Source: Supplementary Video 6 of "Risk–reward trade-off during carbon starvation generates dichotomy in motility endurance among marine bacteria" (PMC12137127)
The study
The authors grow marine bacterial isolates (Gammaproteobacteria) in rich marine broth, wash them into medium without carbon, and use video microscopy and cell tracking to measure swimming over 2 days.

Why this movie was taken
It shows example recordings of nine strains, one per species, 22-28 h after the start of starvation. It is a 3 x 3 composite; left to right, top row: 12B09 (Vibrio anguillarum), F3R08 (Marinobacter sp.), ZF129; middle row: YB1 (Vibrio coralliilyticus), 4B03 (Alteromonas sp.), 3B05; bottom row: A3R04 (Aestuariibacter sp.), C1R06, 3D05. Species are given only where the text names them. Label-free phase contrast, focused mid-depth in a 1 mm deep chamber; no fluorescent marker. Recordings were made at 25-30 frames per second and are played at twice that speed. No clock or scale bar; panels are probably about 0.3 mm wide (stated for the matching Video 5). The videos may contain drift; cell density differs between panels.

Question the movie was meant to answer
About one day into carbon starvation, what movement, if any, do the cells of each strain show?

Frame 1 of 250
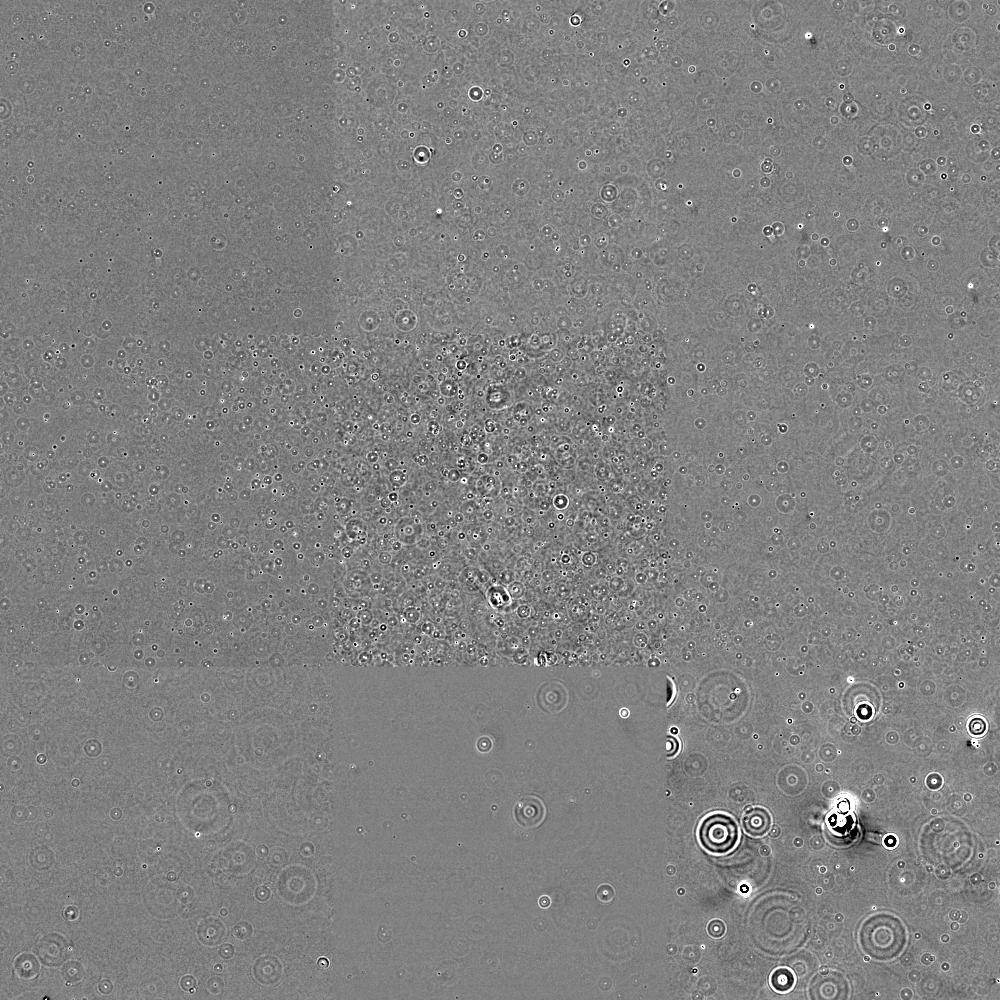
These are nine marine gammaproteobacterial strains, free in liquid and about a day without external carbon. Bacteria like these typically swim by rotating flagella, with motors driven by ions flowing back into the cell; in vibrios, the polar flagellum is known to run on sodium. Maintaining that ion gradient requires respiration, so a starved cell must pay for swimming from internal stores or by consuming its own biomass. Continued swimming could carry a cell to a new nutrient patch, whereas stopping would save energy for survival. The experiment asks which course each strain takes.

At this moment most cells appear as separate, compact bodies spread through the depth of the chamber, sharp near the focal plane and ringed above or below it, so ring size reports depth rather than cell size. 4B03 is the most crowded and YB1 is also dense, while C1R06 has only a few objects in view. 3D05 includes large, strongly refracting bodies among small cells, probably aggregates or debris. Density reflects the sample and cannot be read as survival.

A single frame cannot reveal who is swimming. Propelled cells should follow persistent, individual paths; non-motile cells should only jiggle by Brownian motion or drift together with their neighbours.

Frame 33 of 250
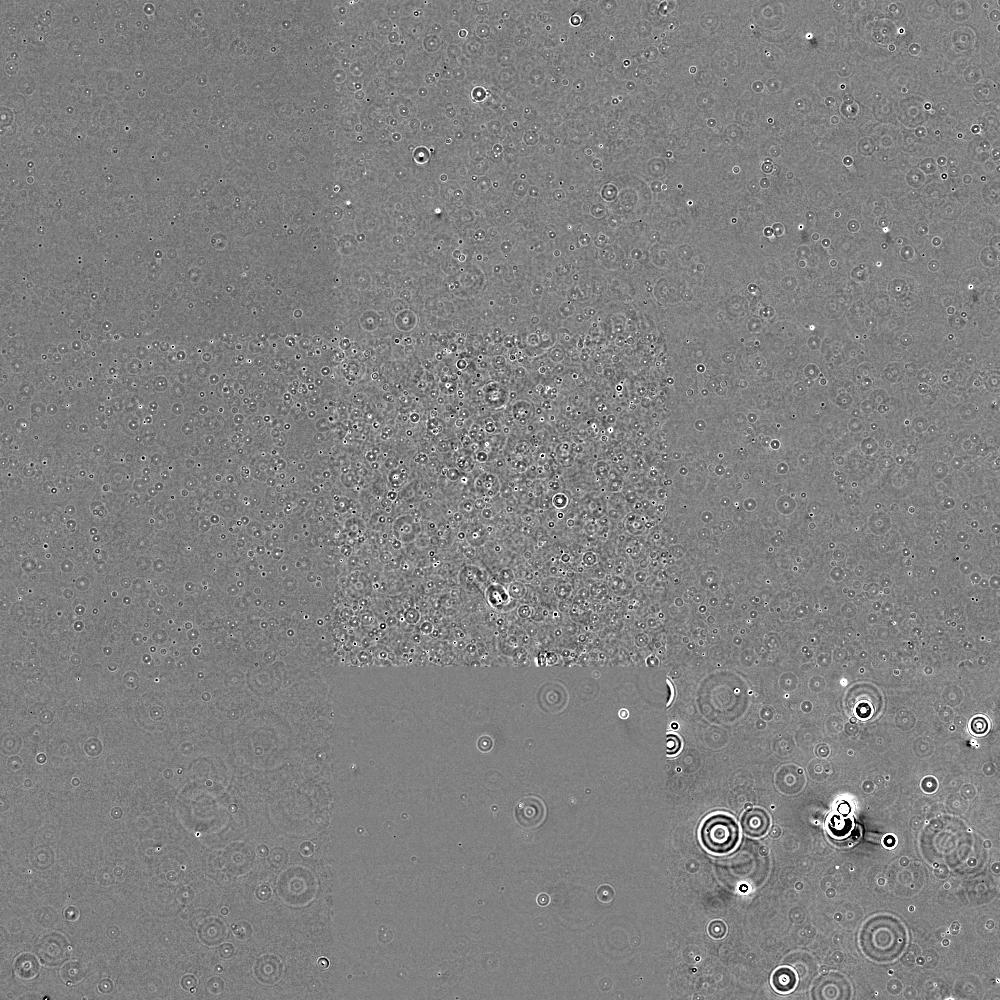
Cells of at least eight of the nine strains are swimming, so a day without carbon has not silenced their flagellar motors. Only about a second has passed, yet single cells trace smooth individual paths of tens of micrometres past neighbours that hold their places, which neither Brownian motion nor shared drift can do. The motors presumably still draw on an ion gradient paid for from internal reserves.

The strains differ in how many cells do this. In YB1 most traceable cells swim, and in 3D05 many small cells run between large bodies that shift by a few micrometres at most. In 3B05 the swimmers crowd toward one edge of the field. 12B09, F3R08 and 4B03 mix short runs with many resting cells. A3R04 is mostly resting rings, but about eight cells cross between them, one covering nearly 40 µm. ZF129 has a few swimmers among many residents.

C1R06 has no fast swimmer; one small in-focus cell shifts about 8 µm, more than diffusion should give. Staying in place cannot separate a stopped motor from death or loss of flagella.

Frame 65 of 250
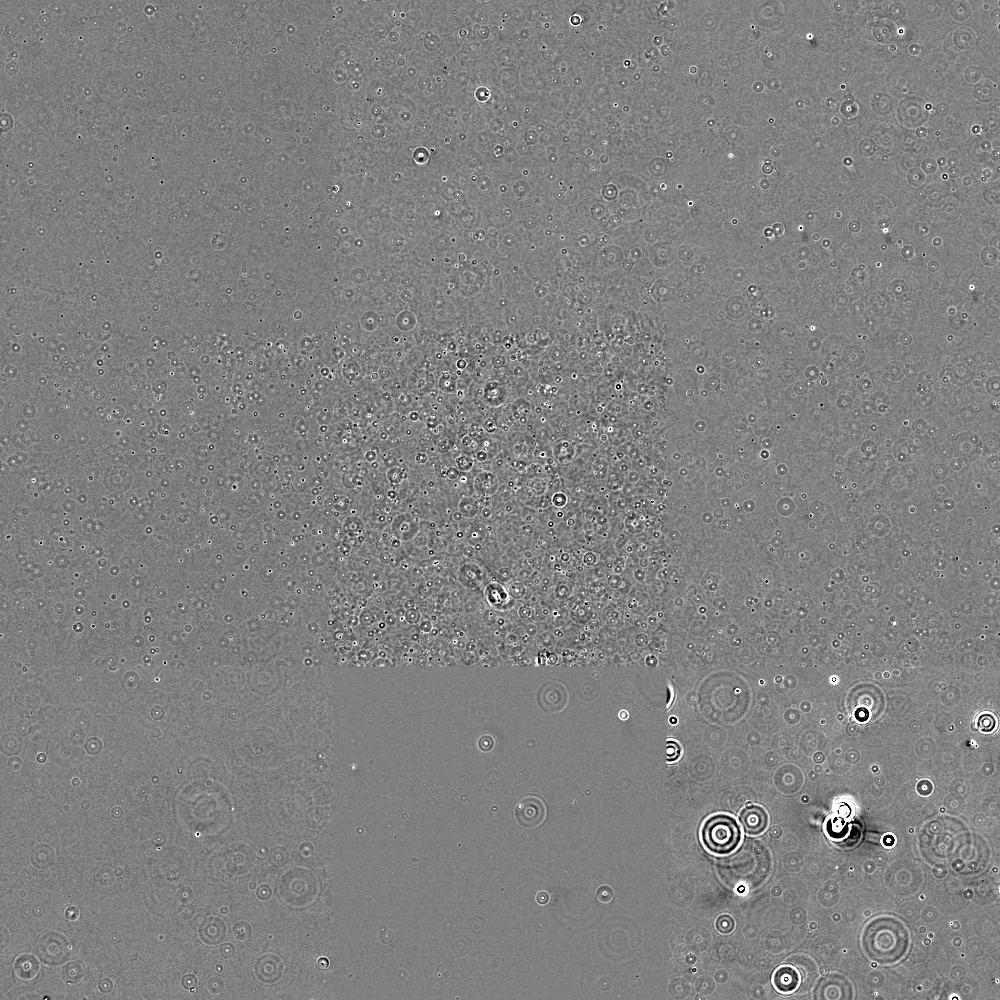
The same strains keep swimming through a second interval, so this is sustained motility rather than a disturbance at the start. A3R04 again has about nine cells on individual runs, up to nearly 50 µm in about a second, while its ringed residents stay fixed: a motile minority in a resting population. ZF129 shows two fast cells and one slower ringed cell moving through a field of residents.

YB1's cells cross in all directions, and 3B05's swimmers are still gathered toward one edge. In 4B03 some twenty cells can now be followed as smooth, often curved tracks of up to about 40 µm between large bodies that hardly move. 12B09 and F3R08 keep shorter runs among residents.

In 3D05, several large bodies shift in different directions, some by several micrometres. Swimmers could jostle or tow them, as particles among motile bacteria are known to diffuse faster (PMC6018794), but slow flow that differs with depth could also carry them. C1R06's residents stay in place; its one in-focus mover advances about 4 µm.

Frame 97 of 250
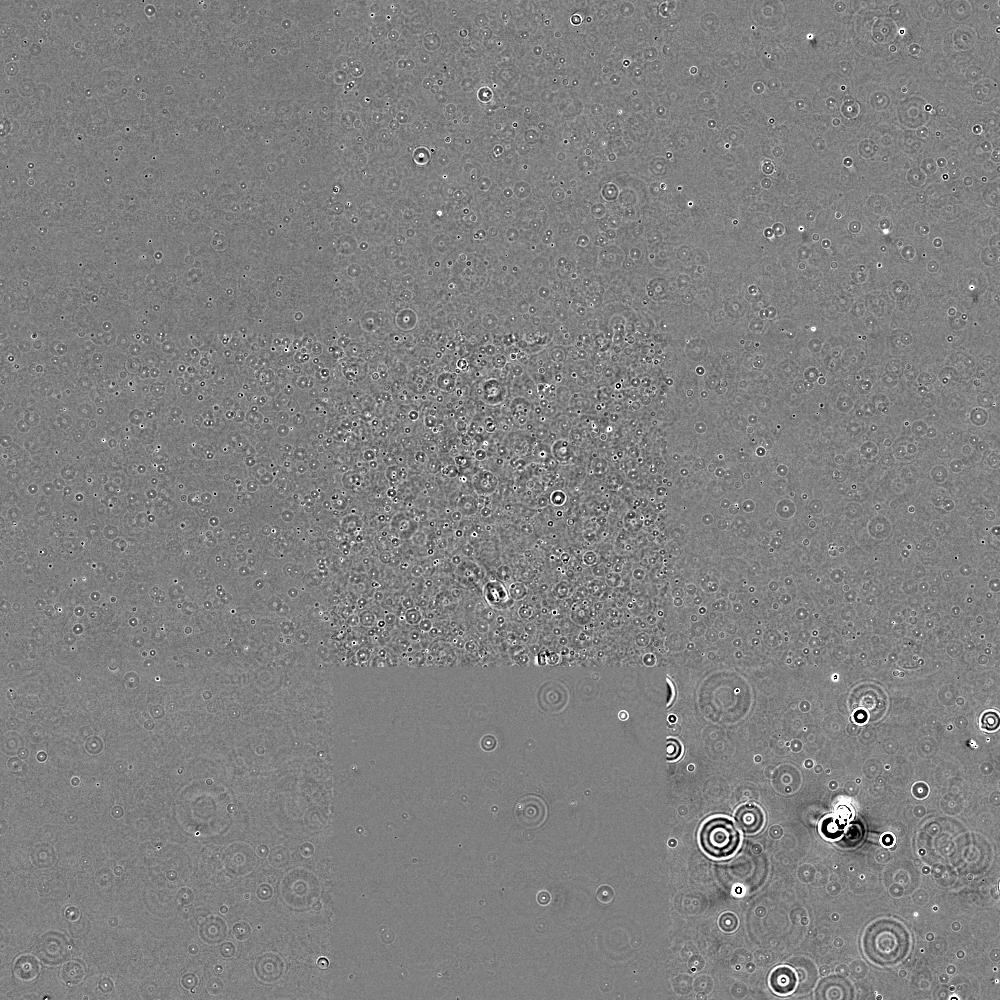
Swimming continues at a similar level in each strain, which points to a steady state of the population a day into starvation. In A3R04 a cell crosses about 40 µm past bright, nearly fixed neighbours, its rings changing as it swims through different depths; about nine cells make such runs. Their resting neighbours share the same medium, so the split lies between individuals.

YB1 and 3B05 keep their fastest cells, at very roughly 30-45 µm per second if every recorded frame was kept. 4B03 has about thirty traceable swimmers among its resting cells. In ZF129 two fast cells cross the field and leave it, while the slower cell keeps advancing among residents.

In 3D05 large bodies creep by a few micrometres, neighbours partly in different directions. Thermal motion alone should move objects this large by less than a micrometre, so pushing by swimmers or local slow flow is needed.

C1R06's faint specks fade in and out in place, so they are resting cells near the limit of visibility. Its one dark mover advances another 5 µm.

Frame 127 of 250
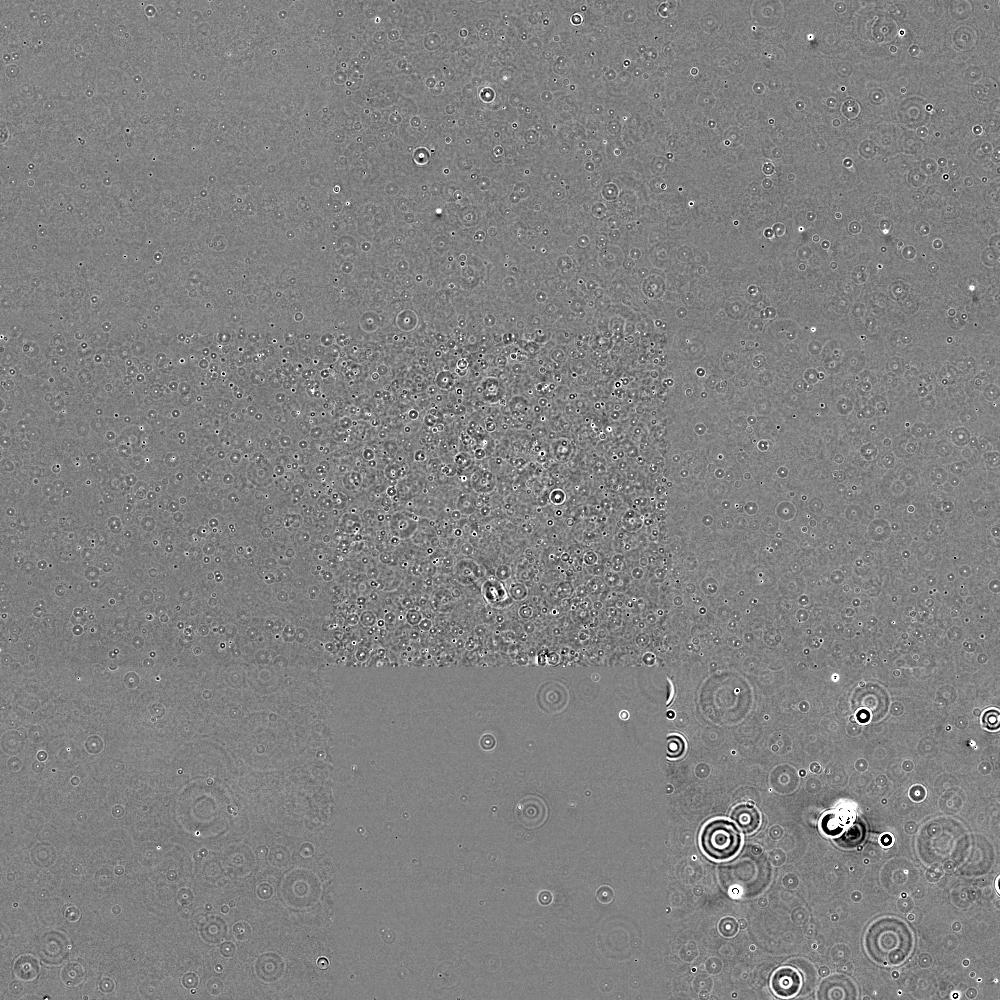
A3R04 is plainly a mixed population: about a dozen cells swim on separate, curving paths of up to 40 µm between residents that do not move. Such runs need a motor that is still energised, probably by respiring internal reserves, so at least these A3R04 cells have not shut down.

4B03 shows the same mixture. Many larger and mid-sized cells stay near their previous places, moving about a micrometre together as a slow drift, while some fifteen cells run up to about 35 µm between them. Most YB1 cells keep swimming, 3B05's swimmers remain concentrated toward one edge, and 12B09 and F3R08 make runs of up to about 20 µm beside residents.

In ZF129 one fast cell swims out of the field, while the slower cell reaches the end of its advance and begins to turn.

In 3D05 small cells run between large bodies that creep only a few micrometres, sometimes in opposite directions; swimmers or depth-dependent flow could drive this. C1R06's mover advances about 10 µm, well beyond diffusion in a second, whereas most neighbours stay.

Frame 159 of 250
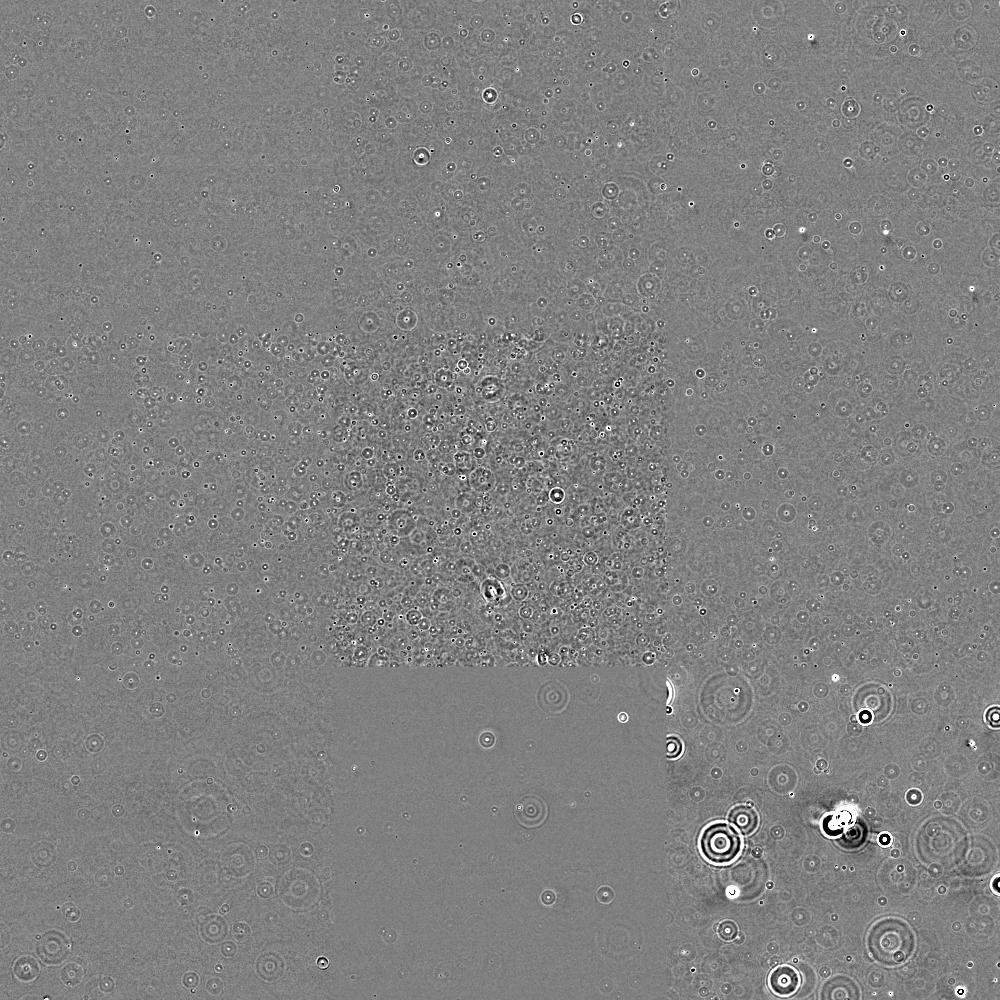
A ZF129 cell has turned almost straight back on its course and now runs more than 20 µm past its motionless neighbours. A near-reversal is what a bacterium with a polar flagellum makes when its motor switches direction, although the flagellum is not visible here. Drift cannot do this while residents beside the cell stay put, so ZF129 holds a small motile minority.

In A3R04 about fourteen cells swim, one for more than 50 µm, between fixed residents. 4B03 has about twenty swimmers beside its slowly drifting larger cells. F3R08 and 12B09 also keep swimmers among residents that shift by only a few micrometres. Since cells of one strain share a medium, these mixtures probably reflect differences between individuals, such as remaining reserves, loss of flagella or motor shutdown.

YB1 and 3B05 keep swimming vigorously. In 3D05 several neighbouring large bodies creep the same way while others farther off move differently, which favours local flow for the bodies but not for the fast small cells. C1R06's mover covers about 12 µm while its neighbours shift little.

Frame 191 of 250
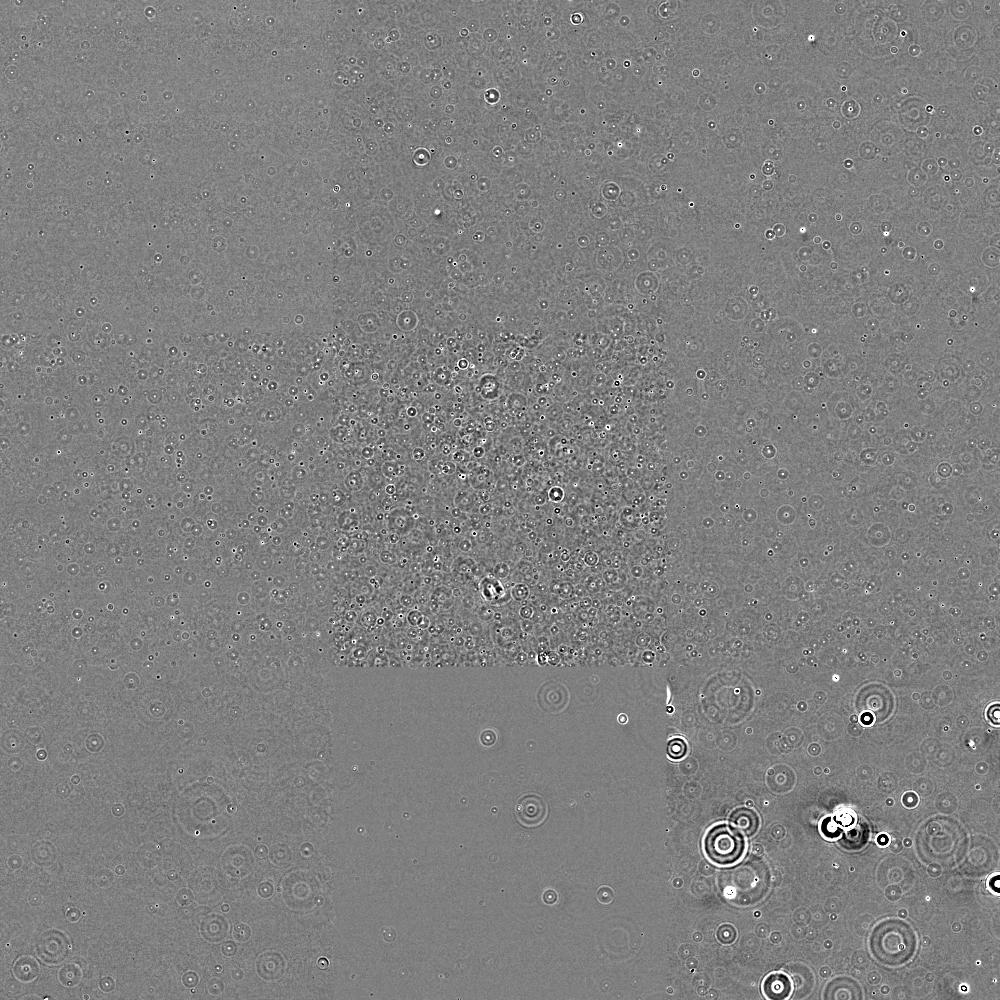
No strain visibly starts or stops swimming over this second or so. A3R04 still sends about eleven cells on runs of up to 50 µm past fixed residents, and 4B03 about twenty on shorter ones. YB1 and 3B05 remain the most active, as expected if respiration of internal reserves still energises their flagellar motors. F3R08 and 12B09 keep swimmers among residents; 12B09's runs are clearer now, about twenty of them, at roughly 15-20 µm per second if every frame was kept, slower than YB1 or A3R04.

The ZF129 cell that turned back continues on its new course but more slowly, perhaps because its motor weakens or because it tilts out of the focal plane.

In 3D05, small cells swim around the central cluster. One large body near the field edge creeps about 9 µm while others move only a few micrometres, some in opposing directions. Local flow or towing by attached swimmers could each explain this.

C1R06's mover advances another 12 µm as most neighbours shift by only a micrometre or two. That pace fits slow swimming, though a local current remains possible.

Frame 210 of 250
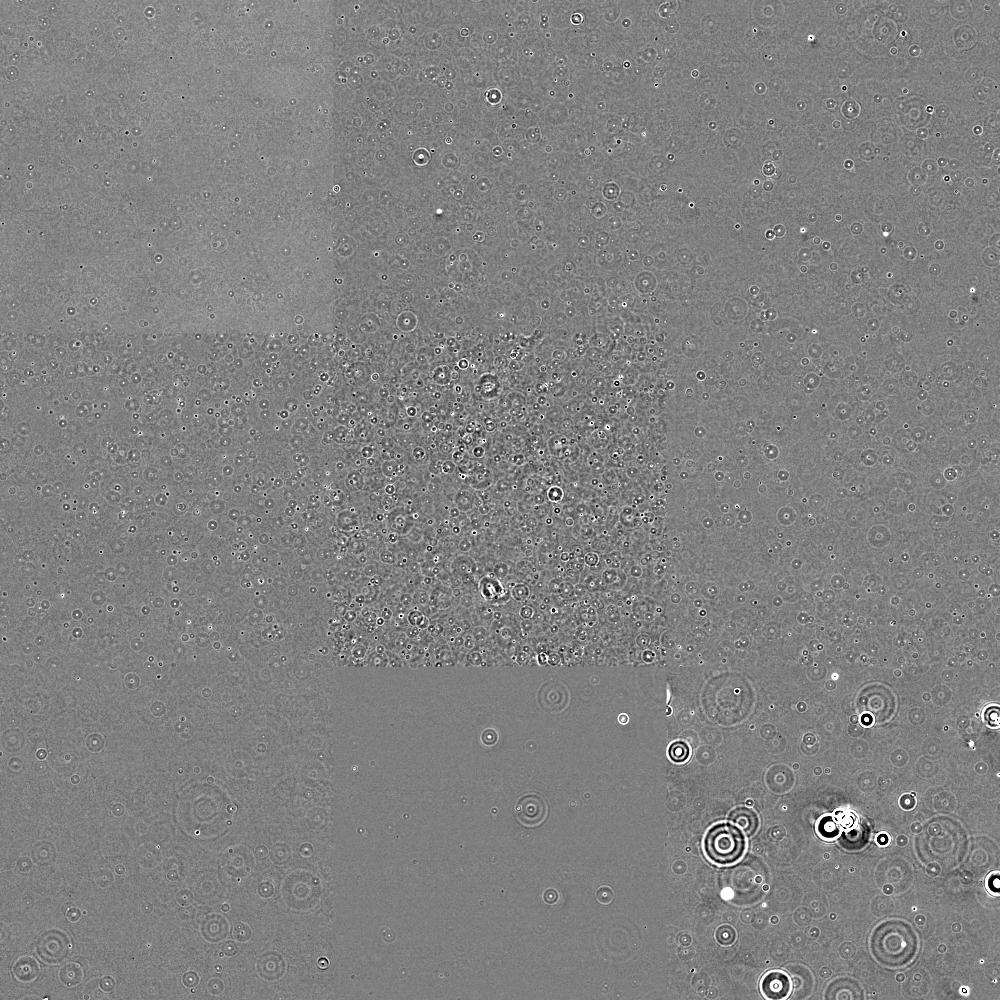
No strain visibly changes its behaviour over this interval of less than a second. YB1's small cells move appreciably even between moments about a tenth of a second apart, too fast for diffusion, so their motors remain energised. A3R04 still has about eleven swimmers, the longest run nearly 40 µm, while its residents barely move, and 4B03 still has runs of up to about 20 µm between its resting cells.

3B05's swimmers remain crowded toward one edge, whereas its resting cells lie across the whole field. Because residents are visible everywhere, uneven focus is an unlikely cause; the swimmers may be gathering by taxis, for instance toward a better oxygen supply, but no gradient is shown. F3R08 and 12B09 keep short runs among residents. The slow ZF129 cell continues between motionless neighbours.

In 3D05 one large body advances several micrometres while another at the edge stays still, so any flow must be local; pushing or towing by swimmers remains plausible. C1R06's mover shifts about 7 µm. 12B09's background brightens, but its cells are not fewer.

